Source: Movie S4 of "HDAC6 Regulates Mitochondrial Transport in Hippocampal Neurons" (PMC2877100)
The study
The authors culture rat hippocampal neurons, label their mitochondria, and use time-lapse fluorescence microscopy to ask whether the cytoplasmic tubulin deacetylase HDAC6 and related signalling have any bearing on mitochondrial movement in axons. They film the same axon segment before and after adding a drug.

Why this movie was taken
It is the one-hour recording made before the drug in the trichostatin A (TSA, a nonspecific HDAC inhibitor, 10 µM) experiment, so no TSA is present; two later one-hour movies follow the addition. Neurons were infected with a lentivirus carrying MitoTurboRFP, so mitochondria appear red on black; the axon itself is not labelled. Single panel, widefield fluorescence, 63× oil objective. Frames are 10 s apart for about 1 h; the printed clock (h:min:s) runs from 00:00:00 to 00:59:49. No scale bar is shown and the direction of the cell body is not given.

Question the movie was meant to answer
How do the labelled mitochondria in this axon segment behave over one hour without the drug: do any move, how many, how far and how fast?

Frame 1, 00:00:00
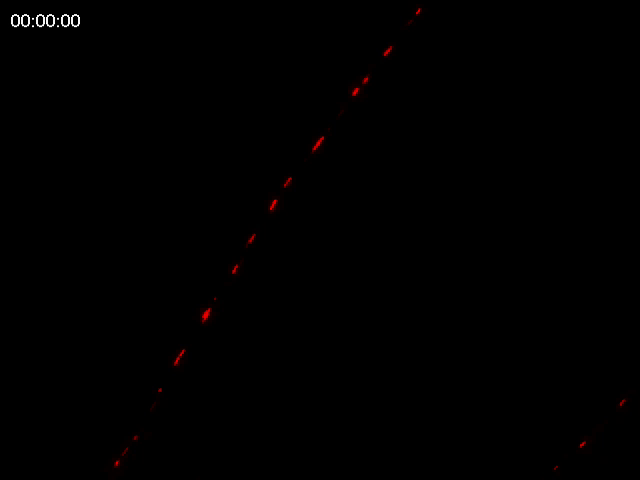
The axon keeps its ATP supply and calcium buffering local by spacing mitochondria along its length, and here MitoTurboRFP shows roughly fifteen of them as short rods and dots in single file. The axon itself is unlabelled, so its course is inferred from that line, and the rods lie parallel to it, as expected of organelles confined in a thin process beside bundled microtubules. Three more mitochondria lie on a separate line, probably another neurite.

In axons generally, kinesin-1 carries mitochondria outward and dynein carries them back, coupled through Miro and TRAK adaptors, while anchors such as syntaphilin hold many in place; in cultured hippocampal axons most are stationary at any moment. HDAC6 removes acetyl groups from α-tubulin, and acetylated microtubules have been reported to favour motor binding, so inhibiting deacetylases with TSA might alter traffic. TSA is nonspecific and also affects histone deacetylases. No drug is present yet: this hour sets the axon's own baseline.

The mitochondria are now discrete and unevenly spaced, some long or bright, others small and faint; the bright ones may be thicker or clustered. One frame cannot separate docked from travelling organelles, and without the cell body's position, movement cannot be called anterograde or retrograde.

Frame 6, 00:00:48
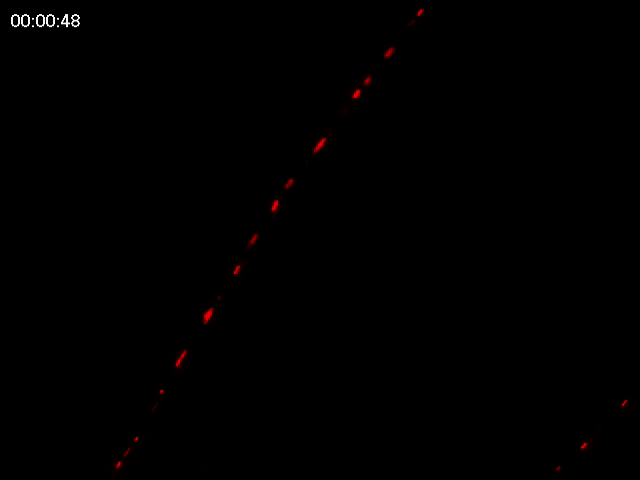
The axon is holding nearly all its mitochondria in place. Over 48 seconds the rods keep their order and spacing, and the slight displacement shared by both neurites is stage or sample drift, not transport. Motor-driven mitochondria elsewhere often run at several tenths of a micrometre per second, so a sustained run would have opened or closed a gap by now. None did, which fits docking, probably by anchors such as syntaphilin, or motors that are not engaged. A pause between runs is equally possible over so short a time.

The one candidate exception is the tiny, faint mitochondrion beside the brightest one: it edges slightly farther away along the axon after about 30 seconds and stays there. That could be a brief motor-driven step or movement on a slack tether, but the shift is very small and needs confirmation. Several rods soften and dim, then partly recover, which fits focus wander better than a change in shape.

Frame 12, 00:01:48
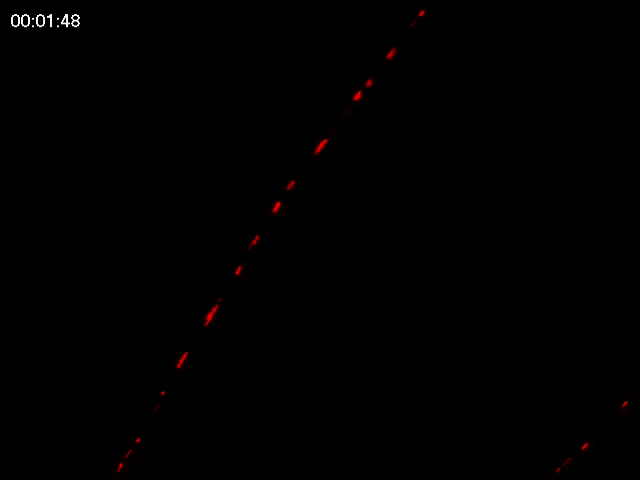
The axon on the second line is now carrying a mitochondrion past docked ones. A faint, slender mitochondrion enters at the field edge at about 1:08, runs between the upper two stationary mitochondria, overlaps the middle one at about 1:38, and emerges beyond it toward the lowest by 1:48. This one-way run, roughly nine short-rod lengths in 40 seconds, is too fast and directed for diffusion. It probably reflects kinesin or dynein pulling along microtubules; assuming rods of 1 to 2 µm, it would be a few tenths of a micrometre per second. Docked mitochondria evidently do not block the track.

In the main axon, spacing holds. The brightest mitochondrion, compact until about 1:30, then extends toward its tiny neighbour, which itself makes no further step. A motor could be drawing out a tubule, or a second mitochondrion could be sliding out of a cluster; fusion with the neighbour is not shown.

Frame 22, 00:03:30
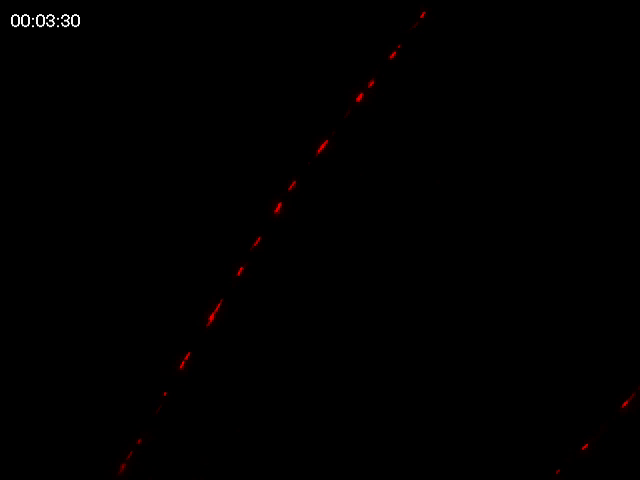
The main axon still holds its rods at their stations, but several change shape without travelling. A small mitochondrion emerges beside the second rod from the far upper end: a faint trace appears there by about 2:38 and is a separate dot by 3:30. It may have been pinched off by Drp1-type fission or may simply have slid out from an overlapping position. The brightest mitochondrion's thin extension, joined up since about 2:08 to 2:18, now reaches where its tiny neighbour sat, and that neighbour is no longer distinct. Contact, overlap or fusion would look alike at this resolution. The next rod below shows a notch by 3:08 to 3:30, suggesting constriction or two abutting organelles, though focus could contribute.

On the second neurite, the traveller is gone by 2:08, presumably past the field edge without docking. By 3:30 a faint, slender extension lies beside the upper docked mitochondrion, probably a second traveller entering from the same side.

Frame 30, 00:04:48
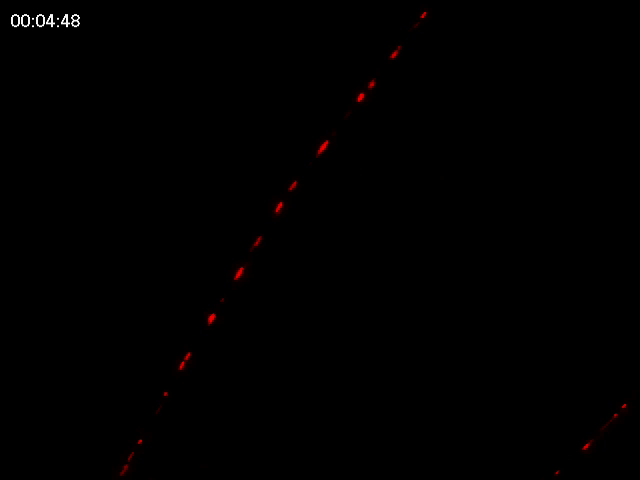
The main axon has moved a mitochondrion from one docked organelle to the next. The slender extension of the brightest mitochondrion separates as its own short rod by 4:08, creeps until 4:18, then speeds up and reaches the next rod toward the upper end by 4:38. By 4:48 that rod is compact and brighter, consistent with overlap; fusion is unproven. This run of about three short-rod lengths probably reflects a motor engaging after a tether gave way. The extension was either an overlapping organelle sliding free or a tubule cut by fission.

A faint dot reappears at the tiny neighbour's old position, so that neighbour was probably masked rather than fused, correcting the fusion option I left open.

On the second neurite, slender material extends past the upper docked mitochondrion by 4:08, and by 4:48 two dots and a faint thread reach toward the middle one. This supports a second traveller, slower than the first, although stretching or division of the docked mitochondrion could contribute.

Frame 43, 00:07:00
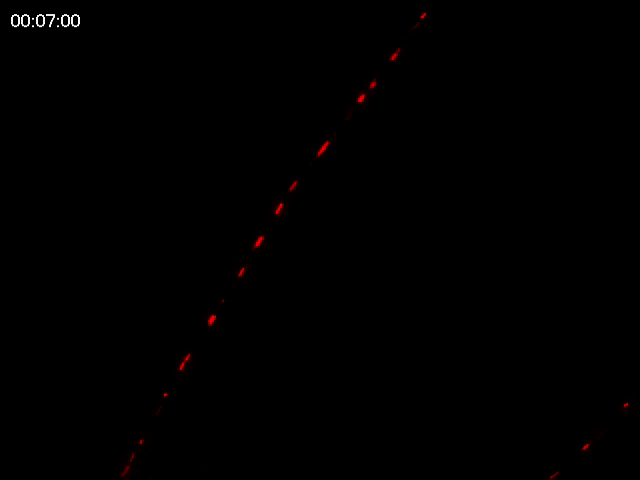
The main axon's traveller has moved one station further, so its stop at the last docked rod was a pause. That rod, bright and compact while the two overlapped, shifts its signal slightly toward the upper end at 5:08. By 5:30 a separate short rod lies between it and the next station, and by 6:00 it has merged into that next rod, which stays brighter and thicker through 7:00 while the one left behind is smaller. Departure of similar material favours overlap over stable fusion at the first stop, though transient fusion, or a different mitochondrion leaving, cannot be excluded. The repeated direction and halting pace suggest a motor that re-engages intermittently.

On the second neurite, the slender body passes the middle docked mitochondrion around 5:30 and reaches the lowest by 6:00, leaving the upper and middle ones in place. This confirms a second traveller, moving the same way as the first, rather than stretching. By 6:38 it has probably left the field; a slim rod at the edge at 7:00 is ambiguous.

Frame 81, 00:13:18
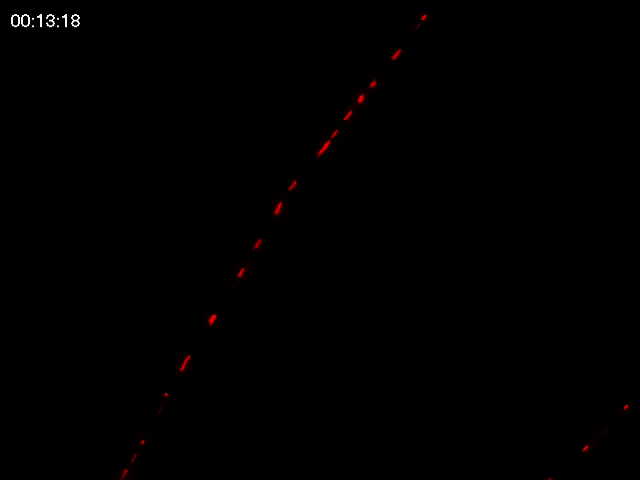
The main axon is now moving mitochondria in both directions past docked ones. The first traveller resumes its run: its host rod stretches toward the upper end by 8:00 and is left smaller by 9:08, while successive stations lengthen or brighten in turn, ending at the long rod at 11:08. An opposing mitochondrion enters from the upper field edge at about 7:18, passes the first rod by 8:18, and the second, third and fourth swell in sequence at 9:08, 10:08 and 11:08. Passing overlap explains these one-minute changes better than focus or fusion.

The two meet at about 12:18, and by 13:18 two distinct rods occupy the gap, over faint pre-existing dots; crossing and rebound are not yet separable. The entrant covers about twelve short-rod lengths in five minutes. Opposite polarity suggests kinesin drives one and dynein the other, though which is unknown. The tiny neighbour leaves its spot at about 10:38, shifting to the rod above, where it is no longer distinct.

On the second neurite, a compact mitochondrion leaves the lowest body soon after 7:00, overlaps the middle one at about 7:18 and passes the upper one by 8:00. It runs opposite to the earlier travellers, about seven short-rod lengths in 40 seconds, so this neurite too carries two-way traffic past docked mitochondria.

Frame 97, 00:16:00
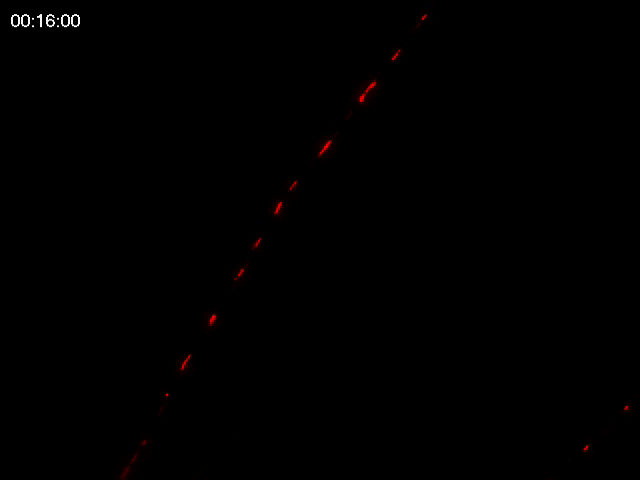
The main axon's two opposing mitochondria separate here, which best fits their having already passed each other by 13:18. By 13:48 the one nearer the upper end has closed on the fourth rod from that end, while the other has joined the long rod below. Each continues in its earlier direction, so separate motors on a shared or neighbouring microtubule track could explain this; meeting and reversing is possible but less simple.

The upward traveller works across the fourth rod, which is elongated at 14:38 and compact and bright by 15:08. At 16:00 the third rod is stretched and abuts the fourth. That is about three short-rod lengths in under three minutes, a halting pace suggesting intermittent motor engagement or resistance at docked organelles. The downward traveller merges completely: the long rod shortens back by 15:08 with nothing emerging below, so it has probably paused in overlap, with fusion unexcluded.

Most other mitochondria, including the second neurite's upper two, stay docked; dimming at the lower end looks like defocus rather than departure.

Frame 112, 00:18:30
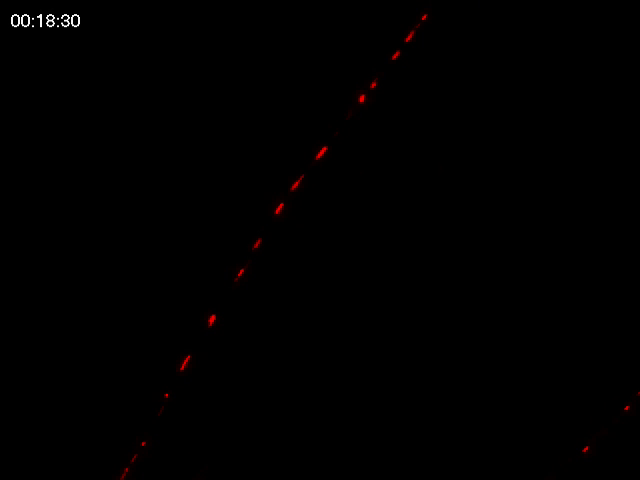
The main axon keeps its opposing mitochondria moving outward past docked ones, in a run-and-pause pattern. The upward traveller frees itself from the third rod from the upper end, which returns to its small size, and covers about three short-rod lengths between 16:18 and 16:48. It then overlaps the second rod for most of a minute, emerges on its far side by 18:00 and sits almost still between the first and second rods. This start-stop pace suggests a motor engaging intermittently; transient tethering at docked organelles could add to the pauses.

The downward traveller also resumes: the long rod sends out a thin tail at 18:00, then shortens as the next rod down lengthens by 18:30. Its earlier merger was therefore probably a pause in overlap, although transient fusion and fission remain possible. The rod left behind sits slightly lower, so it may have been tugged or partly replaced.

On the second neurite, a mitochondrion appears at the upper field edge by 18:00, possibly a third traveller. Rods at the main axon's lower end sharpen again, supporting defocus.

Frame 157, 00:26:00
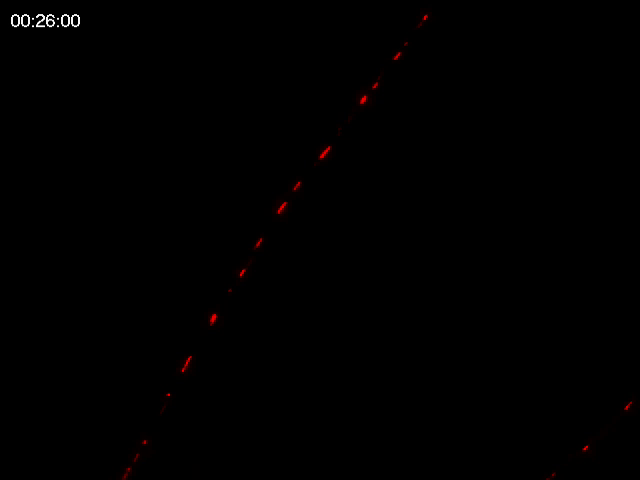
The main axon completes its two opposing transports while docked mitochondria stay put. The downward traveller lengthens or brightens successive stations: two rods farther on by 19:38, against the brightest rod at 21:00, then as a faint slender body beyond the next long rod at 22:18, and it runs off the lower field edge at about 23:08. The stretch to 22:18 is roughly eighteen short-rod lengths in under four minutes, steadier than before, suggesting that its motor stays engaged more of the time. The upward traveller waits beyond 19:38, stretches the first rod at 21:00 and leaves past the upper edge before 22:18. The dot left behind is probably the small mitochondrion seen at 3:30.

A tiny mitochondrion separates from the rod above the brightest one by 21:00, as the traveller passes, moves a little farther down, then stays. It may be the lost tiny neighbour, tugged free, or a fission fragment.

On the second neurite, the edge mitochondrion lingers, then lies against the upper docked one from about 24:38, supporting a third, slower arrival. A small body separates from the lowest mitochondrion at about 25:18 and has shifted slightly upward by 26:00, probably starting a run in the opposite direction.

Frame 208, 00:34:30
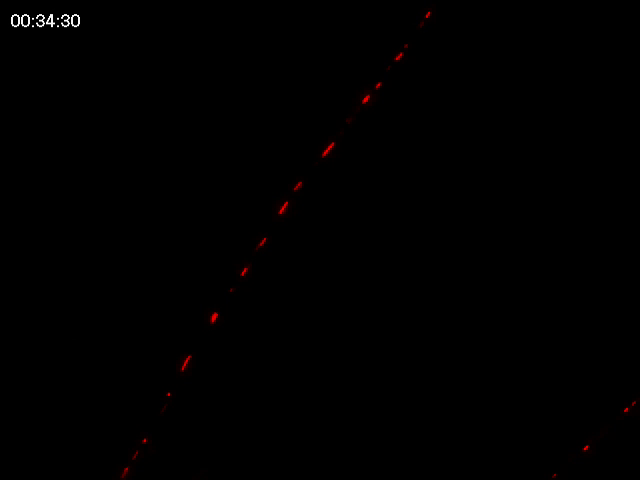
The main axon is in a quiet spell: over eight and a half minutes its mitochondria keep their order and spacing, with only the slight displacement shared along the line. The two earlier travellers are not replaced by any clear new one, so traffic here is episodic, probably because only an occasional mitochondrion engages its motors. The same rods holding position after being passed, and now through this lull, strengthens the case for stable docking rather than pauses between runs. The tiny mitochondrion above the brightest one also stays put.

The second neurite meanwhile carries a small mitochondrion against its earlier inward traffic. The body seen above the lowest one runs up at about 26:20, overlaps the middle docked one from about 26:30, emerges on its far side by 28:30, waits there a minute, then reaches the upper docked one by about 30:08. Two short runs split by a pause in overlap resemble the main axon's halting movers, so intermittent motor engagement or transient tethering could explain both. At the upper station the edge arrival and the docked body part slightly from about 27:48. After the newcomer joins, only two close bodies are resolved there at 34:30, so one is probably hidden in overlap or has left the field; fusion cannot be excluded.

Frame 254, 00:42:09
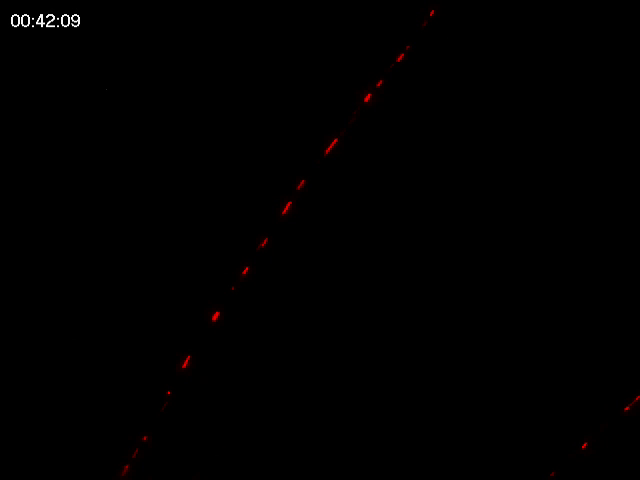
The main axon stays quiet, and its lull now lasts about nineteen minutes since the downward traveller left. Its mitochondria keep their order and spacing, and nothing shows the successive swelling and shrinking of docked rods that marked the earlier travellers. A mitochondrion at even the second neurite's fast pace would need minutes to cross this segment, so a full transit is unlikely to have been missed. The remaining rods are therefore probably anchored, and transport occurs in bursts. The long rod below the brightest one shortens slightly by 38:19 and stays shorter, perhaps retracting a thin end or tilting out of focus; no separate fragment appears.

On the second neurite, the two adjoining bodies hold until about 39:39. The outer one then shifts toward the field edge, which either the third arrival pulled back by the opposite motor or the mover from the lowest body continuing outward could produce. By 42:09 a thin thread links the docked body to the edge, and a fresh arrival overlapping both would look like this. The docked body itself does not follow.

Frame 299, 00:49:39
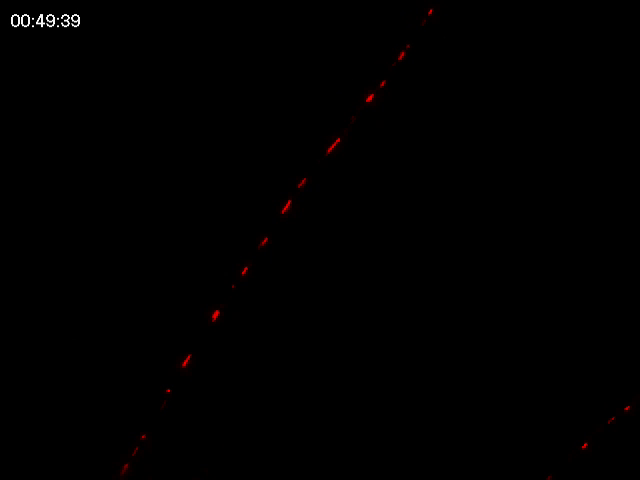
The second neurite is still moving mitochondria inward from the upper field edge, while the main axon extends its lull to more than 26 minutes. At 43:19 a faint, slender body stretches beyond the middle docked mitochondrion toward the lowest, and it is gone by 44:39. It is the thread seen beside the upper docked body at 42:09, so that thread was a fresh arrival, covering about nine short-rod lengths in 70 seconds, near the first traveller's pace. A fainter, shorter body appears behind it at about 43:00 and probably follows it inward.

A separate mitochondrion waits between the upper docked one and the edge through 48:19. By 49:39 the edge position is empty and a slim rod lies between the upper and middle bodies. The upper station lengthens and then sheds the rod on its far side between about 48:49 and 49:31, so it probably slid past the docked one after its motor engaged, though the two could have exchanged places.

The main axon's rods keep their order and stations. Transport next door makes a general failure of motors or ATP supply unlikely, so its stillness more probably reflects local docking.

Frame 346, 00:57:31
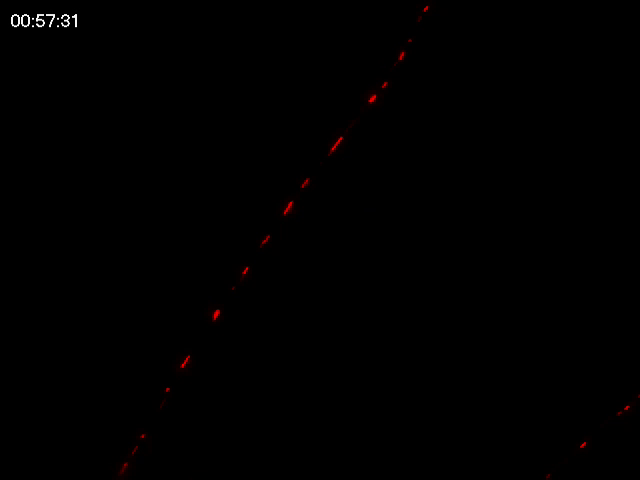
The second neurite passes mitochondria in both directions while the main axon stays docked, its lull in long runs now over 34 minutes. At about 49:49 a small body parts from the slim rod below the upper docked mitochondrion, passes the middle one and reaches the lowest by about 50:39. It may be a fission fragment or a second organelle that overlapped the rod.

The faint body between the lowest and middle stations at 54:49 travels the other way. It separates from the lowest at about 53:49, waits, reaches the middle one by 55:09, emerges beyond it by 55:39, stops beside the slim rod until about 56:19, and lies past the upper docked body at the field edge by 56:39. A dot at that edge at 57:31 may be the same mitochondrion lingering. The slim rod shifts toward the upper docked one at about 55:09, before the traveller reaches it, so it was not pushed; brief engagement of the opposite motor or release under tension could do this.

In the main axon, rods shift sideways together, so the process is probably bending slightly. Only the small dot beside the second rod steps, about half a short-rod length between 52:19 and 53:39, perhaps on a slack tether.

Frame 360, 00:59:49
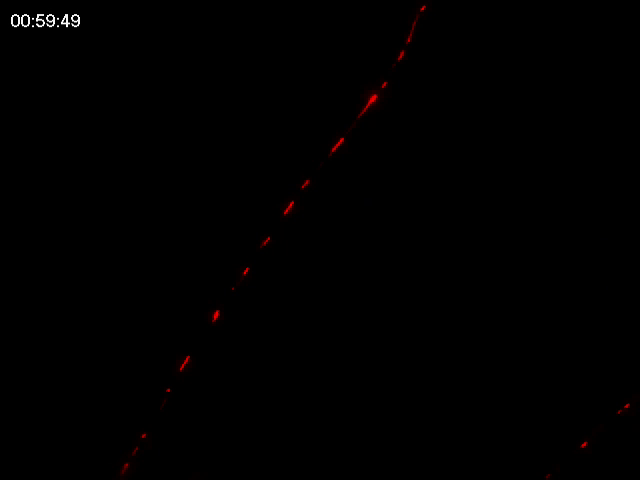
The main axon breaks its half-hour lull by admitting mitochondria from the upper field edge. The first lengthens the uppermost rod at 58:39, abuts the second by 59:01, overlaps the third by 59:31, and emerges as a tail beyond the fourth at 59:49. It covers roughly ten short-rod lengths in 70 seconds with no evident stop, so a motor probably stays engaged past the docked rods. At the assumed rod size, that is again a few tenths of a micrometre per second.

A slender body follows through the first gap, probably a second traveller, though a drawn-out tubule is possible. The docked rods do not follow, so the lull reflected few motile arrivals rather than a blocked track.

On the second neurite, the edge dot is gone and its docked bodies stay put. The baseline ends with mostly stationary mitochondria and sporadic, bidirectional main-axon transport at varied speeds, so a later change under TSA must be judged against this burstiness.

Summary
The axon supplies ATP and buffers calcium locally by keeping most mitochondria docked, while a few travel past them. MitoTurboRFP shows about fifteen mitochondria along the main axon and two to three along a neighbouring neurite, and nearly all hold their order and spacing from 00:00:00 to 59:49. Anchors such as syntaphilin probably hold them, and kinesin and dynein probably move the rest, but no motor or anchor is labelled.

In the main axon, one mitochondrion leaves the brightest docked one at about 4:08, works toward the upper end, pausing in overlap with docked rods, and leaves the field just before 22:18. Another enters from the upper edge at about 7:18, meets the first near 12:18 and leaves at the lower edge at about 23:08. A lull to about 58:30 follows, apart from small local steps, until new arrivals from the upper edge end it. The second neurite carries traffic both ways: several travellers run inward from its upper edge, the first from 1:08 to 1:48, and three run from its lowest body toward that edge, starting near 7:00, 25:18 and 53:49.

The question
Partly answered. Most mitochondria stay stationary, as 00:00:00, 16:00 and 42:09 show. The main axon has two long-range movers, in opposite directions, and one or probably two more at 58:39 to 59:49. The second neurite has roughly eight to ten passages, three of them outward, their identities uncertain where they overlap docked bodies. The two long main-axon journeys span about thirty and forty short-rod lengths, in roughly 16 to 18 minutes. Continuous runs cover about seven to ten lengths in 40 to 80 seconds, a few tenths of a micrometre per second if rods are 1 to 2 µm; halting ones average far slower. Without a scale or cell body position, absolute speed and anterograde or retrograde direction remain unknown. No drug effect can be judged.

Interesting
First, travellers repeatedly pause in overlap with docked mitochondria, as at 4:48 and 16:00 in the main axon and between about 26:30 and 28:20 on the second neurite. This could mean tethering, crowding or transient fusion with exchange of contents. I am confident of the pauses, not of fusion. Photoactivating a matrix GFP in one mitochondrion would show whether its contents pass to another.

Second, traffic comes in bursts and differs between neighbours: the second neurite passes mitochondria in both directions during the main axon's 35-minute lull. This could reflect local control of motor engagement or an irregular supply of movers. The lull is clear, but one recording cannot exclude chance. Longer recordings of many axons, with calcium imaging and a polarity marker, would test this.

Third, some movers are slender and drawn out, as at 1:48 and 59:49, while docked mitochondria and the second neurite's outward movers are compact. Motors may pull at one end against drag. Exposure blur is unlikely to be the whole cause, because the compact mover after 7:00 is at least as fast as the slender one at 1:08 to 1:48; two overlapping organelles could still contribute. Short-exposure super-resolution imaging, with kinesin or dynein acutely inhibited, would separate these.

